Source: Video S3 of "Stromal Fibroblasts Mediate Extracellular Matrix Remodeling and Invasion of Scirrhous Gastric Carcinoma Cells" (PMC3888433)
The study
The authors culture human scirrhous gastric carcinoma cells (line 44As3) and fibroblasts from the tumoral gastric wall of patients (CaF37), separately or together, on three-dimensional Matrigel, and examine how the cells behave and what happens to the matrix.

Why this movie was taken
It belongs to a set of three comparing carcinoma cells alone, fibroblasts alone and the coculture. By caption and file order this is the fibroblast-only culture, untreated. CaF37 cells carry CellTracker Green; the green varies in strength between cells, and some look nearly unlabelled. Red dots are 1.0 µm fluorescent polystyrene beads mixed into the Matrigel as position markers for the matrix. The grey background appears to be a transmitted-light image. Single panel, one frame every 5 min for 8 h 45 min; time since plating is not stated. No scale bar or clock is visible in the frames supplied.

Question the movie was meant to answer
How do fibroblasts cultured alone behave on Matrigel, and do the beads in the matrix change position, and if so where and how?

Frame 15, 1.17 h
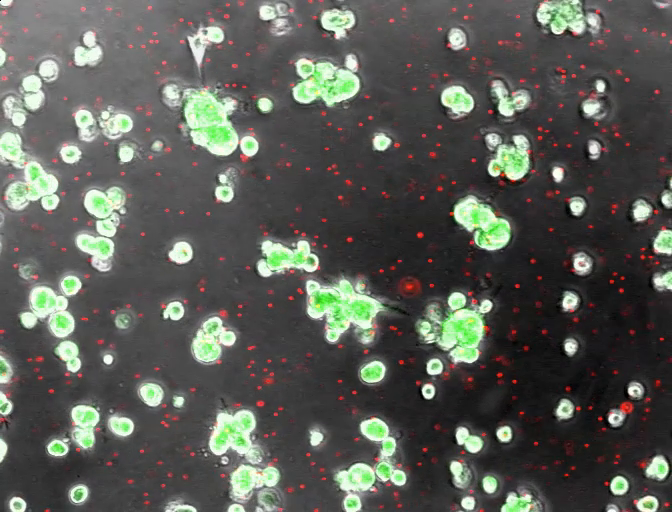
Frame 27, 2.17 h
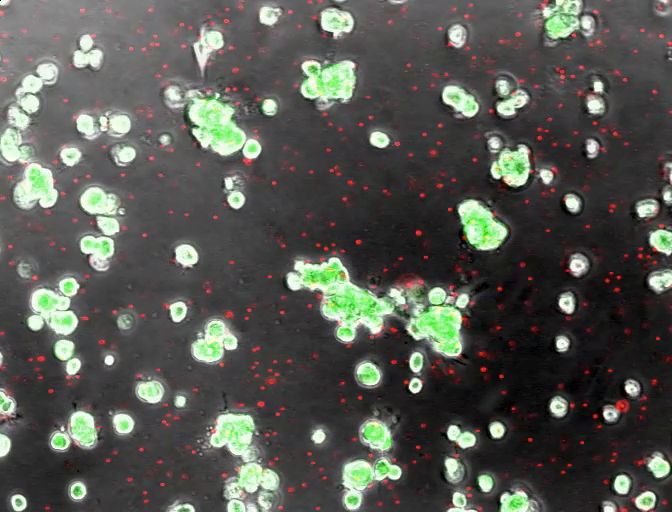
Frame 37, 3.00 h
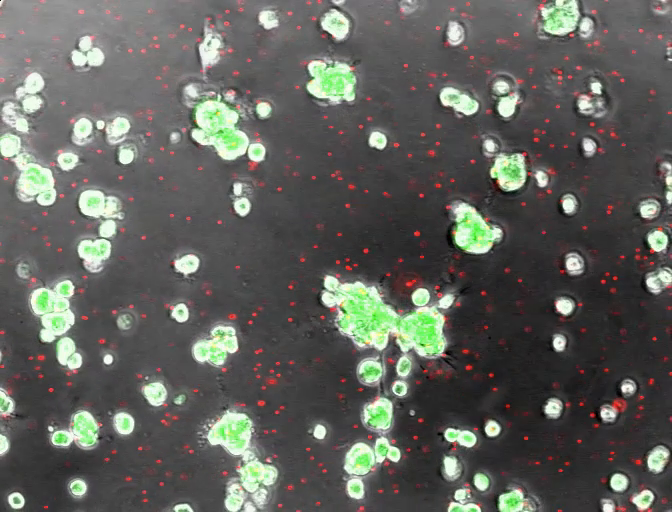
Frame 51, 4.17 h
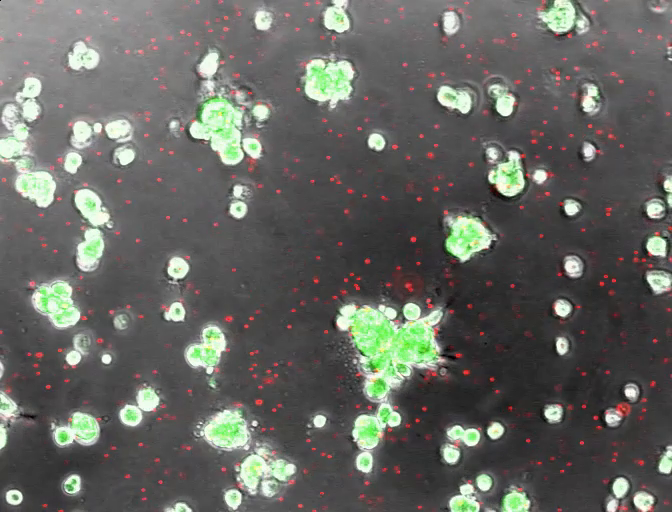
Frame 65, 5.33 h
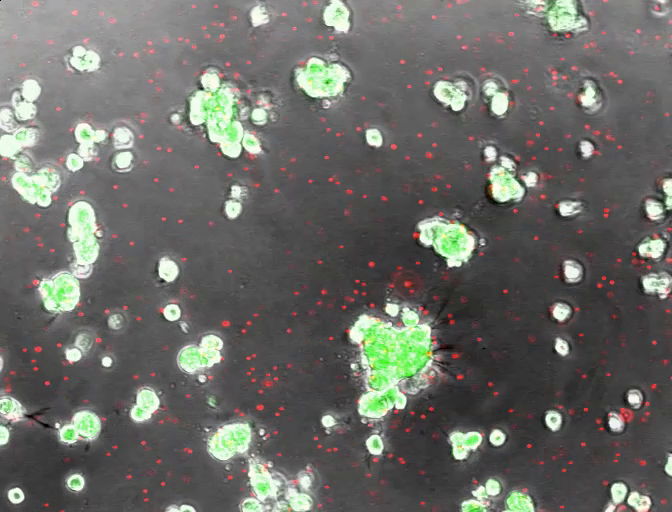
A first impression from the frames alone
A tracer-negative strand appears as the gel below begins to rise, before the clusters close. The strand is faint at 2.33 h and distinct by about 2.5 h. Beads below, nearly still before, start to rise at that time, and the lower cluster docks by about 4 h. The strand therefore probably carries tension. Fibroblasts are known to bundle fibrous collagen between contracting clusters, but Matrigel is a laminin-collagen IV gel without thick collagen I fibres, so a persistent tensed line is less expected. It could be bundled Matrigel, matrix secreted by the fibroblasts, or a thin protrusion too dim to see.

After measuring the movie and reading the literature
Gel moves when a strand joins fibroblast clusters
In two pairs of fibroblast groups in one movie, a thin unlabelled strand became visible between the groups at about the time the soft gel around them changed its motion, most simply because cell arms had met and begun to pull, although neither the pulling nor the strand's make-up was tested.

Fibroblasts on Matrigel stay rounded, clump, and drag the gel towards the clumps. The question was whether a dark, unlabelled strand joins two clumps just as the gel below begins to rise, and whether it is an unusual matrix cable.

What was not tested comes first. Nothing was cut, the strand was not stained, and bead timing was not measured in the coculture. Tension, composition and cause are inferred.

The observation holds. The line rises above background at frames 30-31 and is distinct by 32-33; the fainter line at 29 is visible by eye but within the control range. Fourteen of 30 fitted beads become fast risers, with a median speed change at frame 30.5 (2.46 h), from about 0.2 to 1.9 px/frame upward. The lower cell starts then too, at the speed of the gel beside it. Motion is strongest on the strand's axis, while gel left and right of the central clusters slows. Drift cannot produce this.

The gel was not quite still before. Beads nearest the axis already crept upward, and four of six gap beads first moved down towards the lower cell, then reversed. A second pair behaves similarly. Near frame 87 a line emerges between the lower-left chain and the bottom cluster; beads on the left turn towards the cluster, and those on the right, which had been moving away, reverse. But the right-hand beads began slowing about four frames earlier. So the coincidence is 2 of 2 measured pairs in one movie, without a proven order.

What is the strand? Lack of green does not argue against a cell arm. A bridge that the authors call a fibroblast protrusion in Video S1 is equally dark and unlabelled at its core. In one coculture case, a green fibroblast's dark arm touches a neighbour and later thickens and turns green. Here, blebby knobs stand on the lower cell before the line exists. Protrusions meeting and contracting is the simplest account, about 70% likely. A matrix or mixed cable is not excluded: beads and debris lie along the second line.

The paper already says that CaF37 protrusions attract two clusters together, shows it in Fig. 2A, and describes beads moving towards clusters in this movie. It does not, in what I read, time gel motion against contact. Long-range assembly is also known for smooth muscle on Matrigel with added collagen I. The claimed surprise is therefore weak. What remains is a modest observation: in two pairs, gel motion changes, and in places reverses, at about the time a bridge appears.

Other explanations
1. Bundled or strained Matrigel, or cell-made matrix, between two pulling clusters: about 20% alone; a mixed cell-plus-matrix strand is possible too. For: both sides were pulling gel towards themselves before the line in places; pair-2 gel changed before the line; beads and debris lie along it. Against: knobs come first and look-alikes in S1 and S4 are cell arms. Matrigel is reported predominantly linear (PMC7612859), which makes bundling less likely but does not exclude it.
2. Line is an optical mark of gel already moving (fold or contrast change): about 8%. For: it deepens after the motion starts. Against: straight, lasting, ends on cells.
3. Drift, focus or encoding artefact: <2%. Motion is region-specific and of opposite sign.
4. Central clusters pull harder all round at that time: about 5% as sole cause. For: beads above also turned slightly inward (-0.08 to 0.24 px/frame), and beads over a wide lower area changed near f30. Against: below rises 0.22 to 1.05 while right falls 0.94 to 0.27 and left goes 0.37 to -0.11.

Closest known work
Nearest: PMC3888433 (opened; source paper): same cells, gel and strand appearance, with protrusions said to attract clusters. Left as new: bead motion timed against strand appearance in fibroblasts alone, and local bead reversal, in 2 pairs.
PMC9424768 (opened, passages): airway smooth muscle on Matrigel plus 0.5 mg/ml collagen I; actomyosin-dependent directional movement and branch assembly; cites Harris/Stopak fibroblast-explant collagen lines. Differs in cell type and added collagen; no strand-bead timing in the passages read.
PMC7612859 (opened, passages): Matrigel predominantly linear, collagen I nonlinear and plastic; mechanics only.
Not opened, abstract or opening only: PMC11118126 (alpha-catenin and Piezo1, same smooth-muscle system); PMC6590889 (activated fibroblasts speed coalescence of breast cancer cells in Matrigel); PMC6478854 (fibroblast contractions in collagen attract macrophages).

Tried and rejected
Global drift: rejected, motion is regional. Strand preceding bead motion: not supported; simultaneous in pair 1, and pair-2 right beads slow first. Line at f28-29: within the left control range, so not counted as measured. Label excess on the strand: none (-0.8 to 1.5 against about 101 in the cell), but uninformative because one known protrusion also lacks label. Whole-field surge: mostly rejected by sectors, though the upper sector rose slightly. Upper-gap row measure contaminated by nearby cells. Line filter fails after f36 as cells fill the gap. One lower-right bead changed at f21, far from f30. Two of six gap beads did not clearly reverse. The search returned no paper timing beads against bridges on pure Matrigel, but only abstracts were searchable.

